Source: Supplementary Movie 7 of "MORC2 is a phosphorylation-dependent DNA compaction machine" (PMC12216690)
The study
The authors purify human MORC2, a chromatin-remodelling ATPase, and altered versions of it from insect cells, and test how they bind ATP and act on DNA, using structural, biochemical and single-molecule methods.

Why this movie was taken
It is one of a set of single-molecule films comparing normal MORC2 with mutants and truncated forms. Here the protein is the N39A mutant, which cannot bind ATP. There are no cells: a 48.5-kbp lambda DNA molecule, with biotin at both ends, is tethered to a coated glass surface in a flow channel. The grey-level signal is Sytox Orange, a dye that labels DNA; the protein itself is not labelled. In the general protocol, 50 nM protein is flowed in at 20 µl/min for up to 3 min during imaging; the moment it arrives is not marked. Single panel. The printed clock runs from 00:00 to 01:25 (taken as min:s). Scale bar 1 µm.

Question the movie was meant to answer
Does the shape of the DNA, or the distribution of signal along it, change over time with this mutant, and if so, how?

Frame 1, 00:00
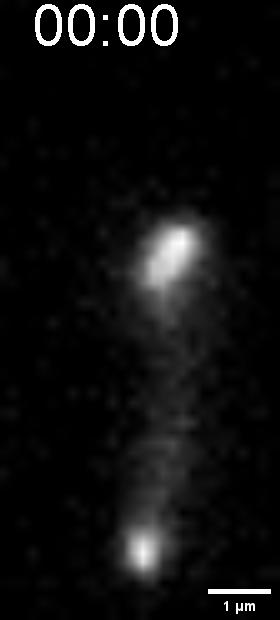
A single lambda DNA molecule, held to the glass by biotin at both ends, is the substrate on which MORC2 will act. MORC2 is a GHKL-type ATPase that works with the HUSH complex in gene silencing. In earlier structural work, ATP binding brought its two N-terminal ATPase domains together, and the N39A mutation blocked this step. The film asks whether the mutant can still reshape DNA without that ATP-driven closure, using only its other DNA-binding and dimerisation regions. Because only the DNA is stained, protein action must be inferred from where Sytox Orange signal gathers or thins.

At the start, the DNA spans about 4.7 µm, against a contour length near 16 µm, so it is very slack and free to be folded, looped or gathered. The stretch between the ends is faint and laterally smeared, as expected of loose DNA moving thermally during the exposure. Much of the signal sits at the two ends: a compact spot at one, and a brighter, elongated mass about 1 µm long at the other. These probably mark the anchored regions, where DNA moves less or has partly stuck or coiled. Protein-driven compaction cannot be excluded, since the arrival time is unmarked, so this frame is a reference rather than a proven protein-free state.

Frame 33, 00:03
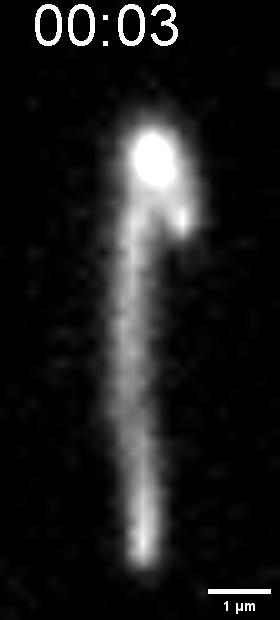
The slack DNA is thrown into a hook, most likely because buffer flow is now dragging it along the channel. The two tether points stay put, but between them DNA-rich signal first shifts to the far end, then appears as a swelling partway along, and by about 2 s gathers at the upper anchor. The free contour then overshoots that anchor by just over 1 µm and doubles back to it, so the short arm's tip marks the anchor and the bend is slack blown downstream.

This corrects my first note: the elongated mass was largely mobile DNA rather than stuck or coiled at its attachment. The bright mass at the bend is not yet evidence of compaction by N39A, because the bend was diffuse moments earlier and bright focus comes and goes within a second. Loose DNA bunching and moving in and out of focus explains this, including the stronger overall signal. Protein may be arriving with the flow, but nothing here shows it binding.

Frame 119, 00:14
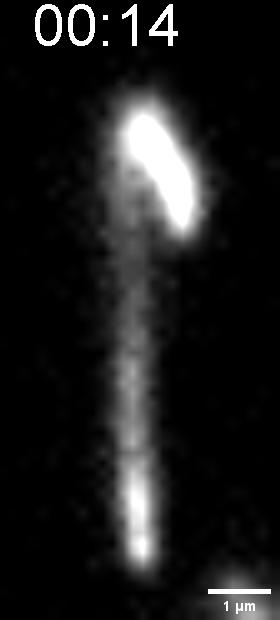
The DNA stays a flow-drawn loop with no stable compaction by N39A, though it briefly collapses. Its two anchors hold still while the bend, about 1.7 µm past the upper anchor at 4.7 s, drops to about 1 µm at 5.0–5.5 s. The arms merge there into one compact spot, with the long arm running straight out of it. By 5.7 s the arms stand about 1 µm apart again. Protein-held compaction could begin like this, but release within a quarter of a second fits a dip in drag better. From about 8 s the bend is usually a little over 2 µm out, so slack is not being taken up.

The whole molecule brightens until about 9–10 s, including DNA beside the lower anchor. DNA moving between regions cannot explain that; flow holding it closer to focus or more Sytox Orange binding probably does.

The dense DNA keeps shifting among the bend, the short arm and a broad block, with the arms open at 12 s and the short arm dense again at 14 s. A protein-bridged cluster should persist, so loosely coiled slack passing around the bend fits better. Brief or weak N39A binding would be invisible here.

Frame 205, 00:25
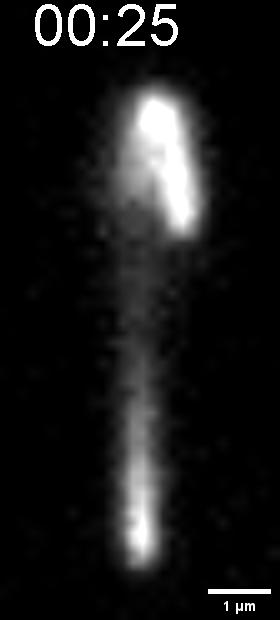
The DNA is still a mobile loop that opens and closes between fixed anchors, with no lasting compaction by N39A. At 16.4 s the bend pulls back to about 1.6 µm past the upper anchor and DNA crowds into a block, but a quarter of a second either side of this the loop reaches about 2.2 µm. By 18.3 s the block-like head has opened into a faint, wide arch with its arms over 1 µm apart, and a quarter of a second later the bend is dense again. No durable bridge held the arms together.

DNA-rich signal gathers at the bend at 19 and 23 s, spreads along the short arm at 21 and 25 s, and thins out at the bend at 22.3 s. Because the short arm is not consistently densest, my lower-tension explanation is insufficient; slack shifting under uneven flow, and through focus, probably contributes. The molecule loses its shape from one quarter-second to the next, which is as expected of slack DNA relaxing under drag and thermal motion. The bend typically lies about 2.2 µm out, as far as at any time so far. Transient N39A contacts remain possible.

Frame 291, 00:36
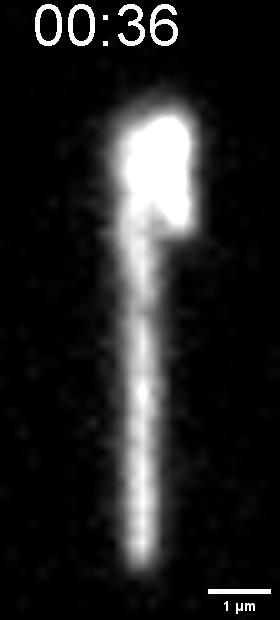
The DNA remains a flow-drawn loop on two fixed anchors, and it is no steadier than before. The long arm, smeared and faint at 25 s, is sharp in many views from 26 s, yet it is faint and wide again at 28 and 31 s. Its average brightness over the interval barely changes. The arm and the head brighten and dim quickly and not in opposition, so DNA passing between them cannot account for the changes; sideways motion during each exposure and small shifts in focus probably dominate.

Dense DNA is often held in the head, but it is not locked there. The head thins out at 25.8, 28.0, 31.2 and 35.7 s, each time regaining dense DNA within about a quarter to half a second. At 32 s it shrinks to a block with faint DNA still trailing beyond, and by 34 s the loop is extended again. At 36 s a dense head forms with the bend about 1.9 µm out, within its earlier range.

This head resembles N39A bridging, but similar heads have formed and dispersed several times already. Weak, reversible N39A contacts could contribute; stable compaction is not shown.

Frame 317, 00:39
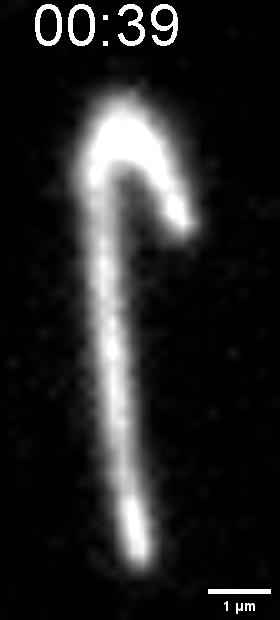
The dense head that looked most like N39A bridging comes apart, so it was not a stable compacted state. Still within second 36, its signal breaks up into a spot at the bend and another at the upper anchor, with faint DNA between them. Dense DNA refills the bend and short arm by 37 s, becomes patchy, and opens into a clear arch at 38 s. By 39 s the arms stand over 1 µm apart at anchor level and the bend reaches about 2.1 µm past it, within its earlier range.

The bend ends this interval dense again, but this needs no protein. The visible path is roughly 9–10 µm, well short of the 16 µm contour, so much slack must be crumpled somewhere. Drag adds up toward each anchor, making tension lowest at the downstream bend, where slack would probably collect. The long arm sways but stays continuous, without shortening. Weak, short-lived N39A contacts remain possible; lasting bridging of the arms is not seen.

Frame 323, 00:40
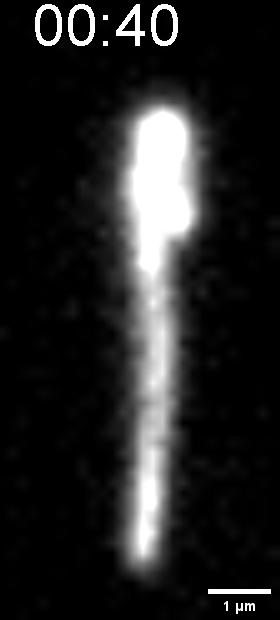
The DNA loop closes: its arms, about 1 µm apart at 39 s, fold into one dense head within roughly half a second. Most of that is the long arm swinging toward the short one, while both anchors hold. The bend still reaches about 1.8 µm past the upper anchor, within its earlier range, so little slack has been pulled in.

As the dense DNA first gathers at the bend and short arm, the long arm fades, as if feeding the head. It then brightens again while the head stays saturated, so blur and focus probably contribute. Arms overlapping in projection would also add their signals without touching.

Dense DNA now continues about 0.5 µm along the long arm, upstream of the upper anchor's level, so slack is not confined to the low-tension bend I proposed. A cluster held by N39A could look like this, but so could crumpled DNA swept together by flow and thermal motion. Only persistence would favour bridging, and earlier closed heads reopened.

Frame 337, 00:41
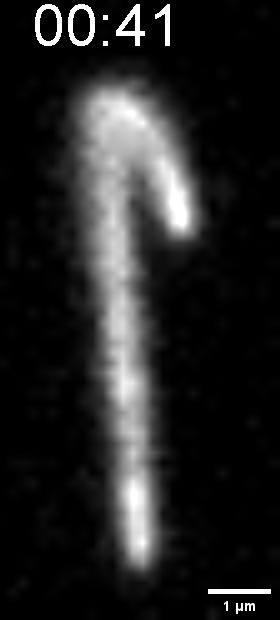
The closed head fails the persistence test: within about a second the DNA reopens into a hook, so N39A did not lock the arms together. The long arm swings away to stand about 1 µm from the short arm at anchor level, while both anchors hold. The bend reaches about 2.1 µm past the upper anchor, slightly farther than before, so no slack has been taken up.

The dense DNA changes place before it disperses. It first lies along the bend and short arm, breaks into two patches there, then appears at the bend and down the adjoining long arm, and returns to an arch over the bend and short arm. Finally the bend dims and spreads, leaving only the short arm's anchored end bright. Such rapid back-and-forth suits loose slack shifting under flow and thermal motion. The long arm does not brighten to match the head's loss, so defocus or motion blur probably exaggerates the dispersal. Brief N39A contacts remain possible.

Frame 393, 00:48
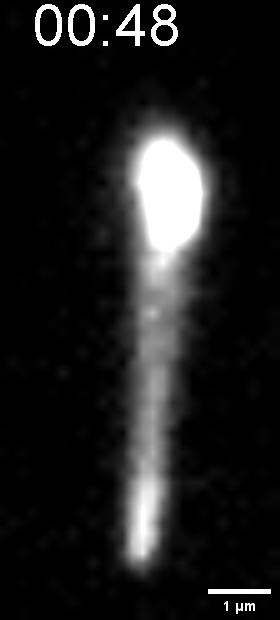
The DNA loop shortens over the last second or so, the most sustained retraction since 6 s and the strongest candidate yet for weak compaction with N39A. The bend is still about 2 µm past the upper anchor at 46–47 s. It then lies at about 1.5–1.9 µm from 47.6 to 48.6 s, where earlier retractions since 6 s had mostly reversed by the next quarter-second.

The head has not stayed intact, however. It is dense in most views from 42 s, but at 45.6 s the bend and the long arm are both faint and smeared, and within half a second they are dense again. The arms close at 44 s, reopen into an arch at 45 s and are still apart near the anchor at 48.1 s. They then merge, so that by 48.6 s the head is one compact mass.

A bright bump beside the long arm at 45 s, about 0.7 µm upstream of anchor level, is present for no more than about a quarter-second. It could be a small side loop of slack, but a stained particle passing in the flow would look the same.

Reversible N39A contacts could help hold DNA in the head, but weaker flow or a thermal recoil would also retract it.

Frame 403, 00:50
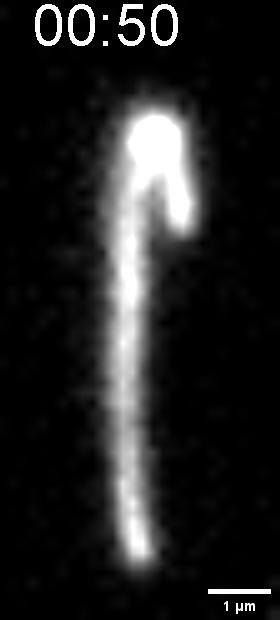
The shortened loop lets go, so the strongest candidate for weak compaction with N39A also fails to last. The DNA bend, about 1.5 µm past the upper anchor at 48.6 s, reaches roughly 2.2 µm during second 49 and eases back to about 1.9 µm by 50 s, with both anchors in place.

The dense head first narrows along the bend and short arm. At 49.1 s it has opened, within a quarter of a second, into an arch with two separate arms, and the long arm brightens as the head dims. That fits crumpled slack unfolding into the arm, though better focus may add to so sudden a change. The opening is itself short-lived: a quarter of a second later a dense head has formed again with the arms close together, and by 49.6 s they are apart once more. At 50 s the long arm is bright and continuous without the bend losing its density, so DNA transfer alone cannot explain the signal.

Opening and closing this fast in both directions suits slack DNA under flow and thermal recoil. Brief N39A contacts that break easily remain possible.

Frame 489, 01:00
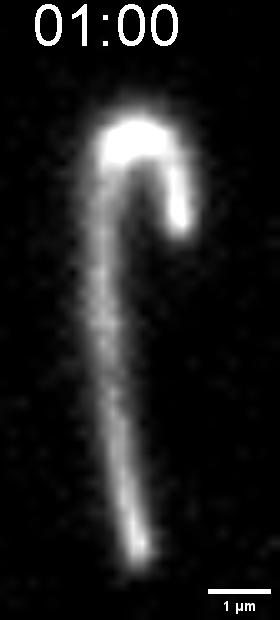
The DNA keeps opening and closing as a slack loop, and N39A still produces no lasting compaction. Its bend swings between about 1.5 and 2.5 µm past the upper anchor, with both anchors fixed, and the reach usually changes from one quarter-second to the next. The pull-back to about 1.6 µm at 55.0 s, for example, is undone by the next quarter-second.

At 55.0 s dense DNA also spreads more than 1 µm along the long arm, upstream of the anchor's level, while that arm bows outward. A brief loss of flow tension would probably let slack spread back this way; N39A gathering DNA into a cluster should not release it again in a quarter of a second, as happens here.

The arms merge at 53 and 59 s, but stand over 1 µm apart by 60.5 s, so they are not durably bridged. DNA is dense at the bend in most views, as expected where tension is lowest, yet the head thins out at 53.3 s and the bend is faint at 60.2 s, with dense DNA left only in the short arm. The head is therefore not a fixed cluster. Weak, brief N39A contacts remain possible.

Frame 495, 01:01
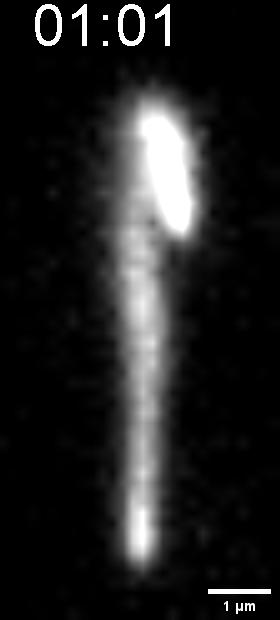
The open DNA arch narrows into a closed head within about a second, but it lengthens as it does so, which suits flow better than N39A bridging. The bend moves from about 1.8 µm past the upper anchor to roughly 2.4 µm, then eases back to about 2.0 µm, while the long arm straightens and swings in. Stronger drag would probably stretch and narrow a loop like this. Protein reeling in slack should instead shorten it. The arms end about 0.7 µm apart at anchor level, down from over 1 µm, so they overlap only nearer the bend.

Dense DNA spreads from the bend along the short arm, splits briefly into two patches, then refills the whole arm. The upper long arm first dims, as if feeding the head, but later brightens while the head stays saturated. DNA near the lower anchor brightens too, probably through steadier position or better focus. Brief N39A contacts remain possible; this closure must persist to suggest more.

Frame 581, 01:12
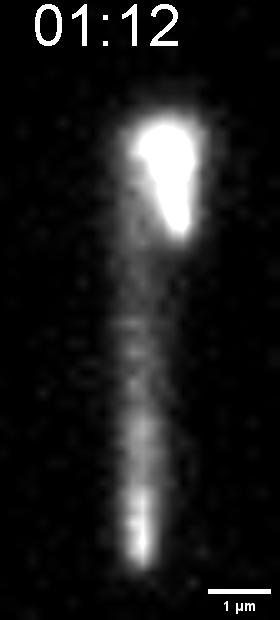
The DNA loop goes on dispersing and regathering its dense head over these 11 s, so N39A neither locks nor holds it. The bend thins into a faint arch at 66.7 s and fades to a smear at 71.6 s, with dense DNA left mainly at the anchored end of the short arm. Each time the head is dense again within about half a second. The long arm is also faint in both, so motion blur or defocus probably exaggerates the loss; a compact protein-held cluster should still have survived as a bright spot.

Between these moments the DNA in the head rearranges from a rounded knob at the bend to a broad block and back down the short arm. The bend mostly reaches 1.6–2.2 µm past the upper anchor. It typically lies near 1.9 µm, slightly less than the 2.2 µm typical around 15–25 s, with wide swings about that level. The arms stand almost 1 µm apart at 66 s, come close at about 70 s and part again by 71 s, so the closure seen at 61 s did not last.

A hazy object beside the head at about 63 s is gone a quarter of a second later, most likely stained material carried past in the flow. Weak N39A contacts remain possible.

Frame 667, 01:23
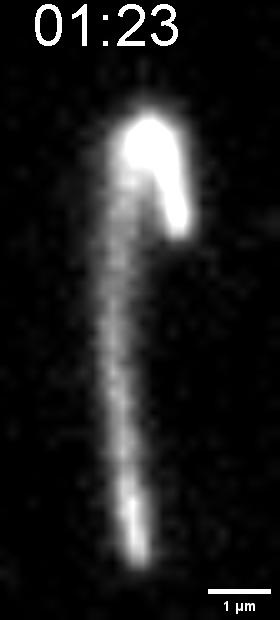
The DNA goes through further rounds of closing, opening, shortening and re-extending, so N39A still shows no lasting compaction this late in the film. At 73.6 s the arms merge into one dense head, with DNA-rich signal running up to about 1 µm along the long arm. A quarter of a second later that head has broken into two patches around a faint bend. At 75.1 s the loop pulls in to about 1.3 µm past the upper anchor, its shortest since 6 s, as a single compact block, but by 75.4 s it is out again. By 77–79 s it has been an open hook, with arms about 1 µm apart, and a closed head.

From about 79.8 to 81 s the bend stays close in, at roughly 1.4–1.7 µm, with DNA crowded into a broad block. It then springs out to about 2.3 µm within a quarter of a second, so whatever held it was easily undone. By about 82.5 s it lies near 1.9 µm with the arms apart.

Under these swings the loop is a little shorter on average: its typical reach is now about 1.8 µm, down from about 2.2 µm around 15–25 s. Slightly weaker flow, slack sticking to the glass, changing dye load or slow, weak uptake by N39A could all do this.

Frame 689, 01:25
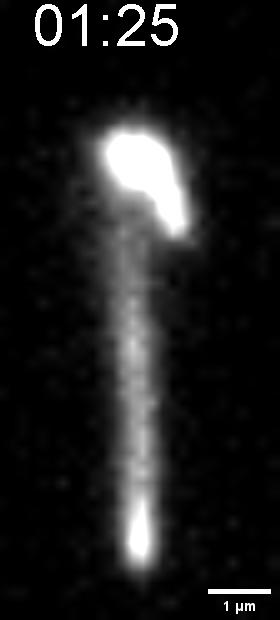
The DNA ends the film as it spent most of it, a mobile loop on two fixed anchors, with no lasting compaction by N39A. At 82.8 s its head disperses once more: the bend becomes a faint, wide arch while the long arm sharpens, and a quarter of a second later the bend is dense again. The arms keep swinging together and apart, so nothing ties them. In the last second the bend, about 1.9–2.0 µm past the upper anchor before, lies at about 1.5–1.7 µm as dense DNA bunches into a block. The film stops before showing whether this retraction would reverse.

The one slow trend is in the loop's length, not in how long its head persists. The typical reach has fallen from about 2.2 to 1.8 µm since about 20 s, and the long extensions have become rarer. In the companion film of the 1–603 fragment the flow-drawn loop also shortens, then leaves no compact focus once it relaxes, so slow shortening alone does not show compaction.

Wild-type MORC2 behaves differently in its films: DNA gathers into compact foci that persist after the loop relaxes. No such focus forms here. The loop never relaxes in this film, though, so weak bridging that would show only without flow cannot be ruled out.

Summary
MORC2 is a GHKL-type ATPase. In earlier work on its N-terminal fragment, ATP binding drew two ATPase domains together, and N39A abolished nucleotide binding and this dimerisation (PMC5811534). The full-length protein also has a C-terminal DNA-binding region and a second dimerisation domain (PMC11879086), so ATP-independent contacts are conceivable. Here one lambda DNA molecule is held at two points about 5 µm apart. Its contour is about 16 µm, leaving ample slack for a protein to take up.

At 00:00 the slack DNA is a faint, mobile stretch between its ends. By 3 s it is a hook beyond the upper anchor, probably drawn out by flow, and it brightens until about 9–10 s. It collapses to a compact spot at 5.0–5.5 s and reopens. Thereafter the bend mostly lies 1.5–2.4 µm past the anchor.

The loop's arms merge and part, and its head disperses and regathers, usually within a quarter to half a second. Longer retractions at 47.6–48.8 and 79.8–81 s also reverse. Dispersals continue late, at 66.7, 71.6, 73.9 and 82.8 s. Under these swings, typical reach falls from about 2.2 µm at 15–25 s to 1.8 µm at 75–85 s. Drag, thermal motion and shifting slack can account for the fast changes.

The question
Yes, both change. The DNA goes from a slack form (00:00) to a flow-drawn loop (by 00:03), then fluctuates rapidly in shape, with signal moving among bend, short arm and upper long arm throughout. The only slow change after the early brightening is the modest shortening of the loop, mostly after about 45 s. No persistent compact focus forms, and the head is dispersed about as often late as early.

In the wild-type film, by contrast, the flow-drawn head narrows to a spot and, once the loop relaxes, DNA collects into two adjoining foci that persist to 59 s. In a second wild-type film a focus forms at the bend of a flow-held loop and persists. The S87A, 1–603 and 604–1,032 films show flow-drawn loops that relax without such foci. N39A therefore lacks wild-type-like compaction in this film. Limits are one molecule, unmarked protein arrival, a saturated head, no protein-free film in the set and no relaxation of this loop. Weak binding or bridging cannot be excluded.

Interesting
1. The loop shortens by about 0.4 µm late in the film. Weakening flow, slack sticking to the glass, changing dye load or slow uptake by N39A could cause it. Confidence in the trend is high for this molecule; in a protein cause, low, because the loop also shortens under flow with 1–603. Stopping the flow and comparing many molecules with and without N39A would separate these.

2. Most retractions vanish within a quarter of a second, but two last over a second (47.6–48.8 and 79.8–81 s). They could reflect flow fluctuations or easily broken contacts; I favour flow. Tracking beads alongside the DNA would show whether flow drops then, and high-salt washes would test for contacts.

3. DNA beside the lower anchor stays bright and steady from about 10 s to the end, although drag should make tension high there. Restricted sideways motion probably keeps it sharp, and partial sticking is possible. Its constancy argues against N39A gradually gathering DNA at that site. Confidence is moderate; labelled protein or reversed flow would test it.

